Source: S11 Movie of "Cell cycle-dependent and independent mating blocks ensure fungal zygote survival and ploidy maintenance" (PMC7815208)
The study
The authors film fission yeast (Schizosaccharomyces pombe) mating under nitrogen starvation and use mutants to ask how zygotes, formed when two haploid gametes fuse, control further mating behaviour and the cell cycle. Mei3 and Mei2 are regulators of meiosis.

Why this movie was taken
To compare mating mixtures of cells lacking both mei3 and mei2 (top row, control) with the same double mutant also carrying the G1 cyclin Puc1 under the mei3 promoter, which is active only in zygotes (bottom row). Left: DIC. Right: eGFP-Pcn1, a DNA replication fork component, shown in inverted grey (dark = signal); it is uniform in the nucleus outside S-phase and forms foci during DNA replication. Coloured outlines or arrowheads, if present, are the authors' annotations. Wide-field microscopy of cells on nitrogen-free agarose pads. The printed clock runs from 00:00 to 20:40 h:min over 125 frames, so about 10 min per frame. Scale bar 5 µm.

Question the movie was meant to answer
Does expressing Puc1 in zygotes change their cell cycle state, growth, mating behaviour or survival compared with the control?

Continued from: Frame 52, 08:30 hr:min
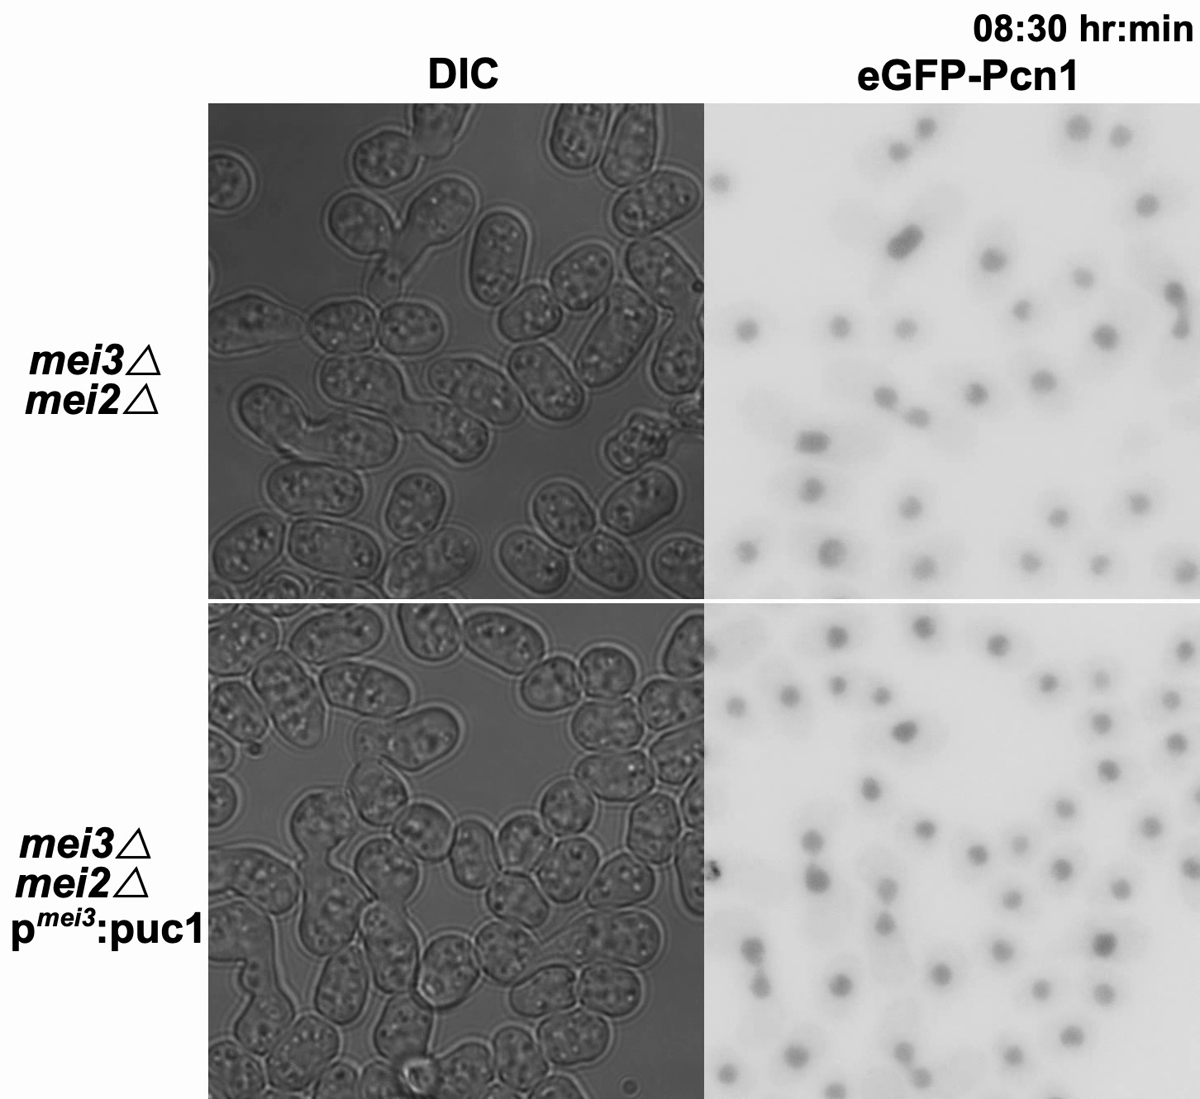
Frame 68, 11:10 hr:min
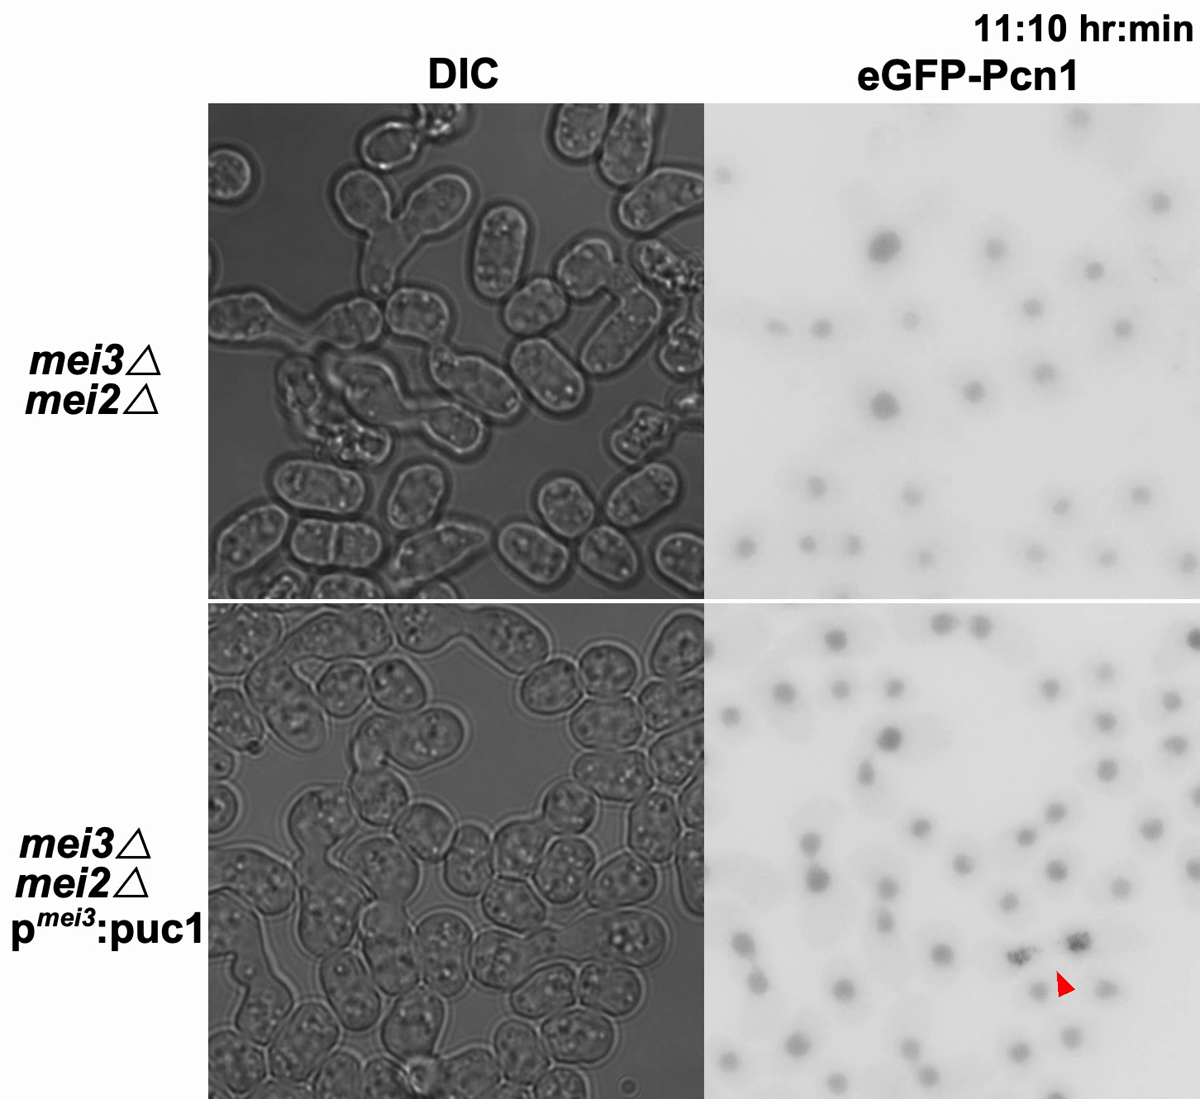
A *puc1* zygote now gives the clearest evidence for zygotic S-phase. At the arrowhead, the nuclei move from about 8 to 5 µm apart by 09:10, marking fusion; both are smooth at 10:30, clustered by 10:40–10:50, and still clustered at 11:10. This near-synchrony, about 1.5 h after fusion, suggests that Puc1-CDK in a shared cytoplasm triggers replication before karyogamy; starvation-leftover S-phase would probably not start in both nuclei together. The edge candidate keeps its foci until 09:00 and leaves a pale, even nucleus by 09:10, so its S-phase also ends, after about 2 h. The response varies: four older *puc1* pairs keep unmerged nuclei without foci. Three more pairs converge, including the upper outlined pair at 11:00.

Control zygotes show no sustained replication foci, and mating-associated growth is becoming costly. The nuclei of two pairs merge by 09:20–09:30. Then three zygotes lose Pcn1 and collapse: the second by 10:30, an edge pair by 11:00 after its merged nucleus distorts, and the upper pair, an empty shell by 11:10. Misdirected wall digestion probably causes lysis. Two nuclei next to the dying edge pair condense for one or two frames with granular cytoplasm at 10:50, then recover, which looks like stress rather than S-phase. Another control pair fuses, its nuclei converging after 10:30.

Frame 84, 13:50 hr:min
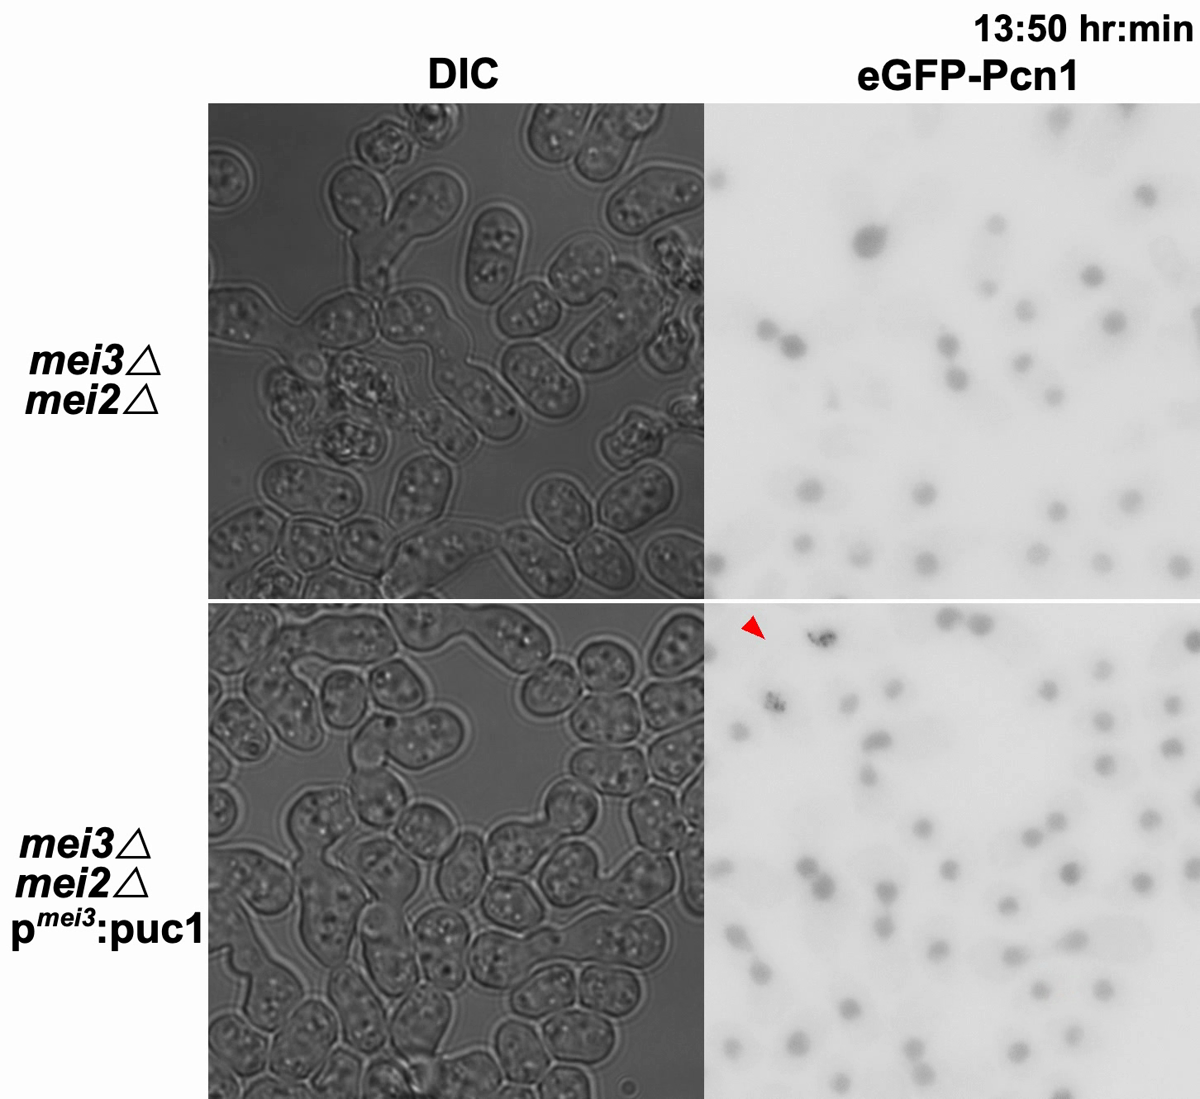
Puc1 now appears to have driven a further zygote into S-phase, while the arrowhead zygote finishes replicating. In the newly marked bent *puc1* zygote, both nuclei switch from even to clustered Pcn1 within one interval, 12:30–12:40, though still about 6 µm apart, supporting a shared cytoplasmic trigger that does not need karyogamy. The earlier zygote's nuclei stretch toward each other, with small foci strung between them around 11:20–11:50, lose their last foci by 13:20–13:30, and remain separate: its S-phase lasts about 2.7 h. Other *puc1* pairs still lack foci, the oldest about 11 h after fusing. Since the arrowhead zygote responded within 1.5 h, slow build-up of Puc1 alone cannot explain them; expression or CDK inhibition probably differs between zygotes. At the field edge, where the first candidate replicated, a pale nucleus stretches back into view by 13:50, perhaps entering mitosis.

Control zygotes do not replicate. The first zygote's merged nucleus looks angular only briefly. The third zygote loses nuclear Pcn1 by 12:40 and shrivels, another probable lysis. The left pair's nuclei come nearly into contact by 12:30, and a new pair fuses, its nuclei drawn together with a thin link by 12:50–13:00.

Two unfused control cells also divide their nuclei, at 12:50 and 13:20, so starvation arrest remains incomplete.

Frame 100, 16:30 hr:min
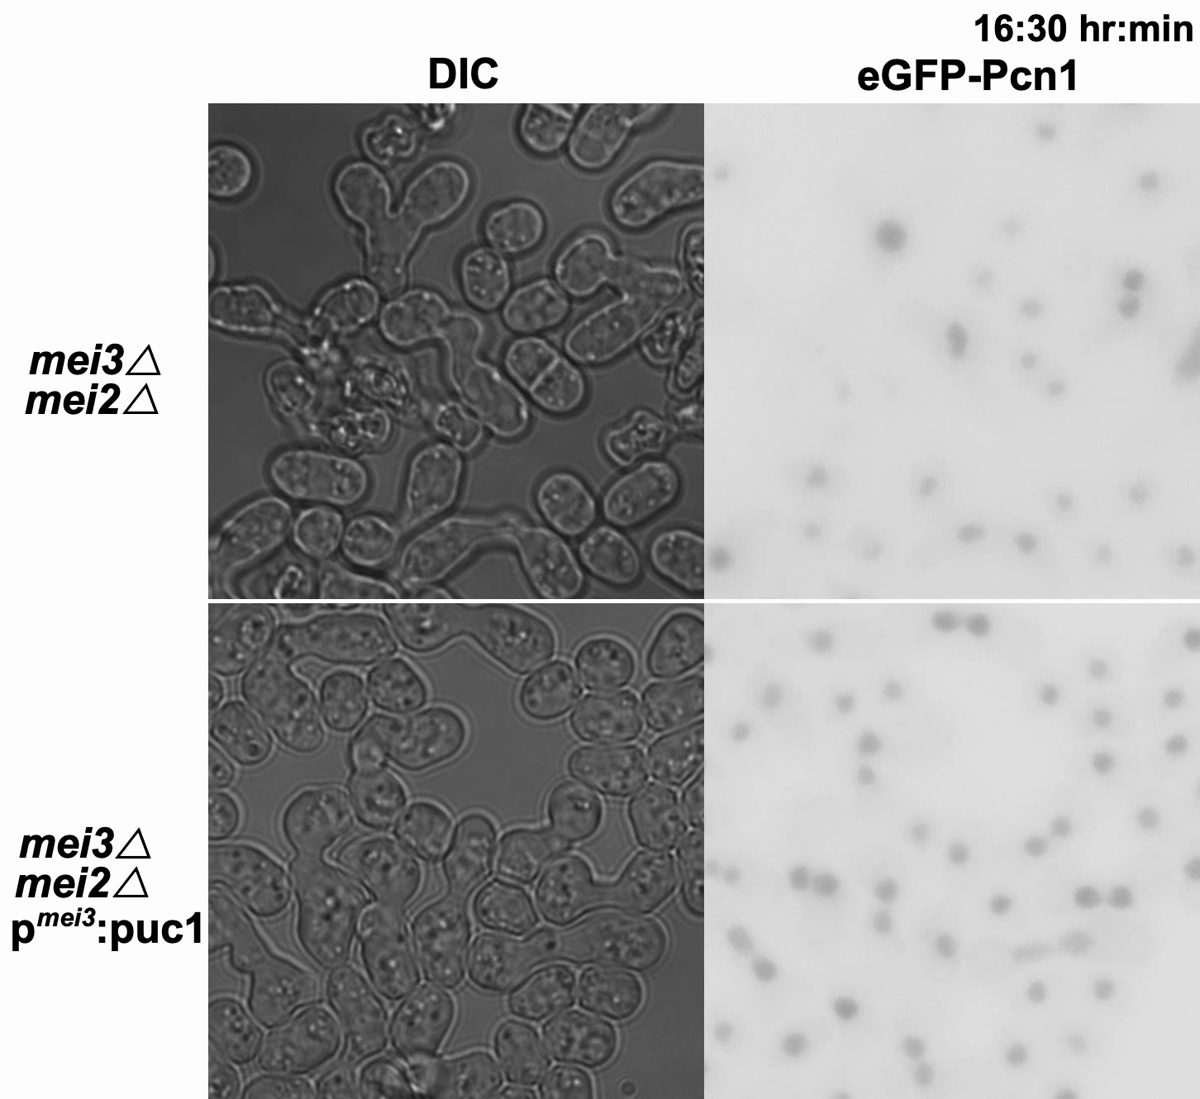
The bent *puc1* zygote completes S-phase, again with its two nuclei in step. Its Pcn1 stays clustered through 14:40, shrinks by 15:10 to a compact spot in one nucleus and a weaker one in the other, and is even in both by 15:40. That is just under 3 h, like the earlier zygote, and shared CDK activity in one cytoplasm probably coordinates the nuclei.

Mitosis is now beginning to follow zygotic S-phase. In the arrowhead *puc1* zygote, about 3 h after replication ended, the pale nuclei stretch into bars at 16:20–16:30 while still unmerged. At the field edge, the pale nucleus of the earlier candidate splits into two small ones by 14:10–14:20, probably a first zygotic division, though part of that cell is out of view. The lower outlined pair fuses, its nuclei converging at 14:10–14:20, but shows no foci by 16:30; nor do the older pairs.

Control zygotes fuse nuclei without replicating. The left pair completes karyogamy by 15:40, then loses Pcn1 abruptly at 16:20, suggesting lysis; a focus shift alone would not erase only this nucleus. The middle pair becomes one lobed body, and two further pairs converge, suggesting fusion. The *puc1* zygotes remain intact. Recently divided unfused controls septate, and one separates.

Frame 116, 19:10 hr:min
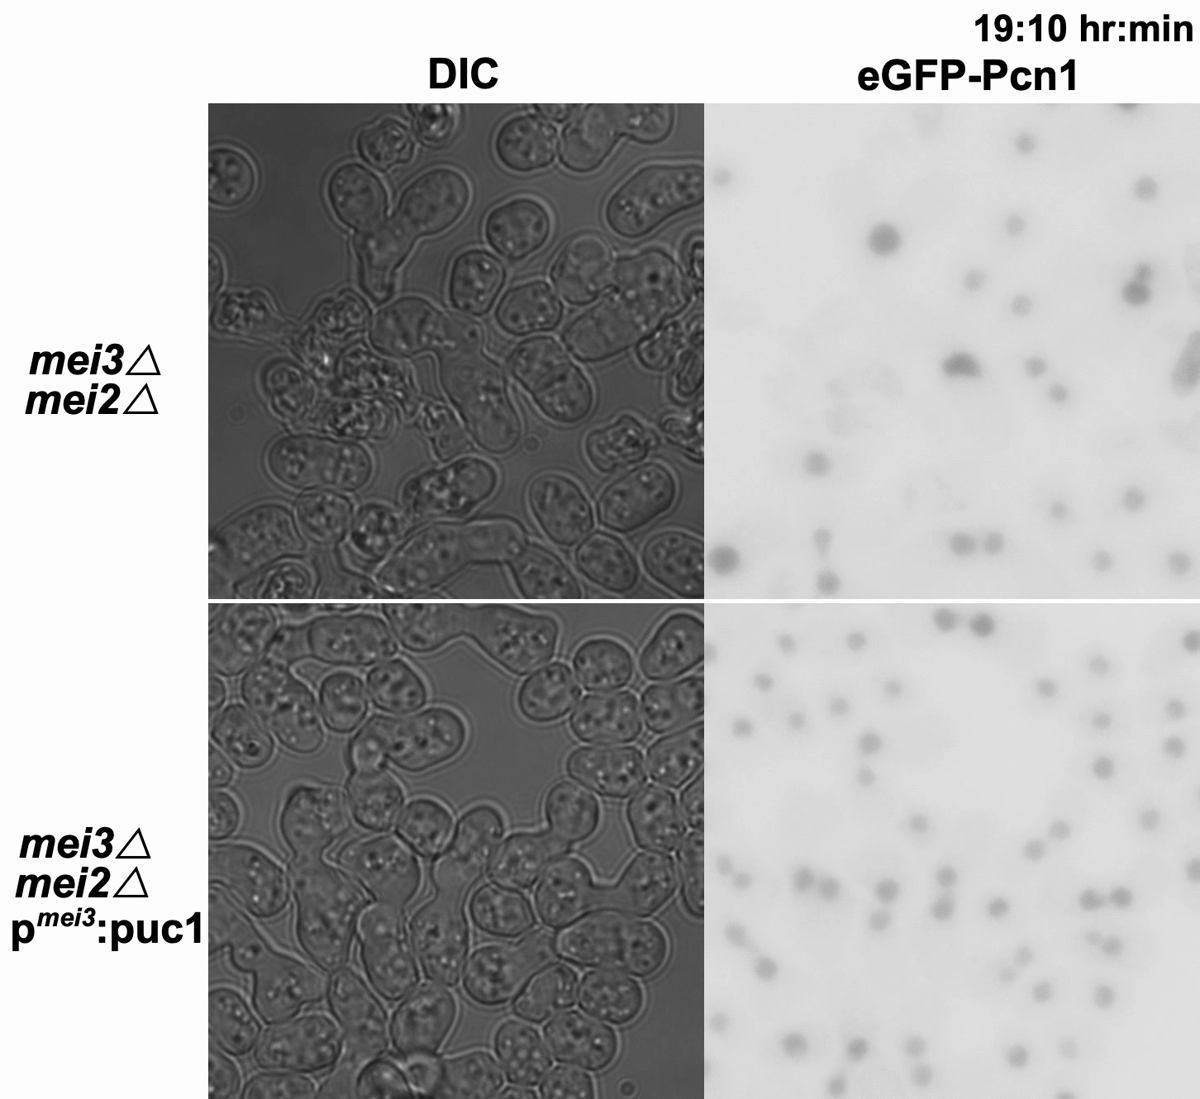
Puc1 now appears to carry zygotes through mitosis and into cytokinesis. In the arrowhead *puc1* zygote, the stretched nuclei become four smaller ones by 17:10–17:20. A septum crosses its neck by 17:40–18:20, and by 18:40 a rounded new end separates two halves with two nuclei each. In the bent *puc1* zygote, both nuclei stretch together at 17:50 and are four by 18:00, a little over 2 h after replication ended; a septum cuts across one arm by 18:40. The parental nuclei had not merged, and meiosis is blocked, so these are probably parallel haploid mitoses synchronised by shared CDK activity.

Two more *puc1* pairs draw their nuclei together by 17:20–17:50, without foci yet.

Control zygotes still show neither clear replication nor division. The left pair has shrivelled, confirming lysis, and another pair, whose nuclei approached by 17:30, loses Pcn1 between 19:00 and 19:10 and collapses. A new pair at the lower edge draws its nuclei together by 18:00. In the upper-right pair, the nuclei press into one bilobed body of shifting proportions, so karyogamy there is not complete.

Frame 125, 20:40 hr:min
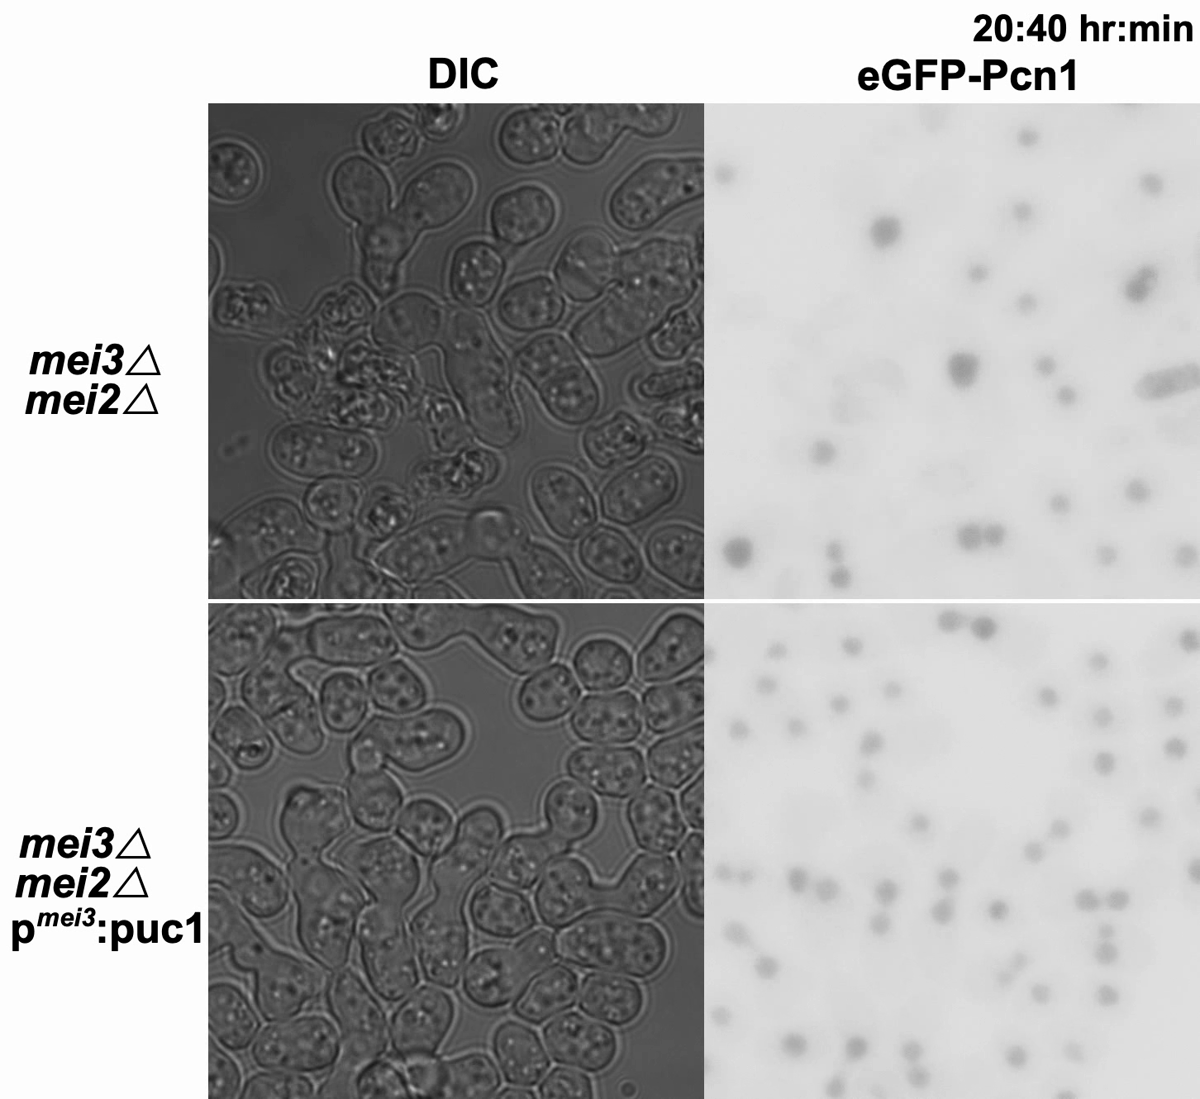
The control zygotes continue fusing their nuclei without replicating. The middle zygote's merged nucleus changes from a crescent to a rounder, compact body, probably as the two joined envelopes relax into one. The lower pair's nuclei come into contact, while the upper-right pair still has two lobes. The first zygote keeps its single nucleus, with no foci and no division, many hours after fusion. Another control zygote, already without nuclear Pcn1, shrivels further, consistent with death.

The *puc1* strain shows no new foci and no collapse. The two halves of the divided arrowhead zygote stay apart behind their new wall, with two nuclei each. The bent zygote keeps the septum across one arm and forms another boundary across the other arm from about 19:30, so its four nuclei are being parcelled into separate compartments. In the *puc1* pairs that never replicated, the two nuclei still lie side by side, about 18 h after fusion in the oldest.

The movie therefore supports zygotic Puc1 pushing some zygotes through S-phase, mitosis and cytokinesis before karyogamy. It also suggests better survival: most control zygotes followed have lysed, whereas no *puc1* zygote has, although at least eight fused by 10:30 and were watched for 10 h or more.

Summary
Nitrogen starvation stops fission yeast from proliferating, but only after leftover cycles. One control cell and three *puc1*-strain cells, all unfused, replicate in the first 3 h; those three divide at 04:00, 05:30 and 07:20–07:30. Many other cells divide at 02:10–03:00. Partners grow together, digest the wall between them and fuse from about 02:20, and their nuclei then converge. Without Mei3 and Mei2, zygotes cannot take the normal route into meiosis.

The first control zygote bulges at its neck by about 03:00, completes karyogamy by 03:30–03:50 and extends a projection that reaches a neighbour by 07:10. Control zygotes never show sustained replication foci. About seven of twelve lose nuclear Pcn1 and shrivel (07:00, 10:30, 11:00, 11:10, 12:40, 16:20, 19:10), probably lysing during misdirected wall digestion.

In the *puc1* strain, two fully visible zygotes enter S-phase, at 10:40 and 12:40. Each replicates for 2.7–3 h in both unmerged nuclei, has four nuclei by 17:20 and 18:00, then septates. A zygote at the field edge probably does the same (foci 07:10–09:00, division about 14:10). Eight other pairs show no foci.

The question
The movie answers the cell-cycle part fairly clearly: zygotic Puc1 can drive S-phase (clustered Pcn1 in paired nuclei), mitosis and cytokinesis (septa 17:40–19:30), which control zygotes do not do. The response is incomplete: about three zygotes of thirteen.

Growth and mating behaviour are answered partly. A control zygote extends a new projection, and no *puc1* zygote I followed makes a comparable one, suggesting that Puc1 restrains mating.

Survival probably improves. No *puc1* zygote lyses, and at least eight fused by 10:30 and were followed for 10 h or more, longer than most control zygotes survived. One field per strain is still few; lysis counts aligned to fusion time would settle it.

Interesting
1. No *puc1* pair merges its nuclei; the oldest stay 2–3 µm apart for 18 h, whereas several control pairs merge within 1–5 h. Puc1-CDK may block karyogamy, and if so it acts even in zygotes that never replicate. Moderately sure of the difference, unsure of the cause: in the paper's S10 Movie a *mei2*Δ zygote without this construct also keeps two nuclei for hours. Test: image spindle poles and envelopes, with Puc1 induced before or after nuclear contact.

2. Both nuclei of a zygote replicate and divide nearly together, suggesting that a diffusible cytoplasmic trigger sets timing. Fission yeast can also begin meiosis in two unfused nuclei of one zygote, so it does not seem to check karyogamy first [PMC3673945]. Fairly sure of the synchrony, less of the cause. Test: use a CDK activity sensor, or fuse gametes at different cell-cycle stages.

3. Zygotic S-phase (2.7–3 h) is longer than in unfused cells on the same pad (about 1.3–1.7 h), so starvation on that pad alone may not explain it, though the zygotes replicate hours later and may be hungrier. Puc1 may fire too few origins, or two genomes may share scarce nucleotides. Moderately sure. Test: raise dNTP supply, restore nitrogen, and follow a checkpoint marker such as Rad52.

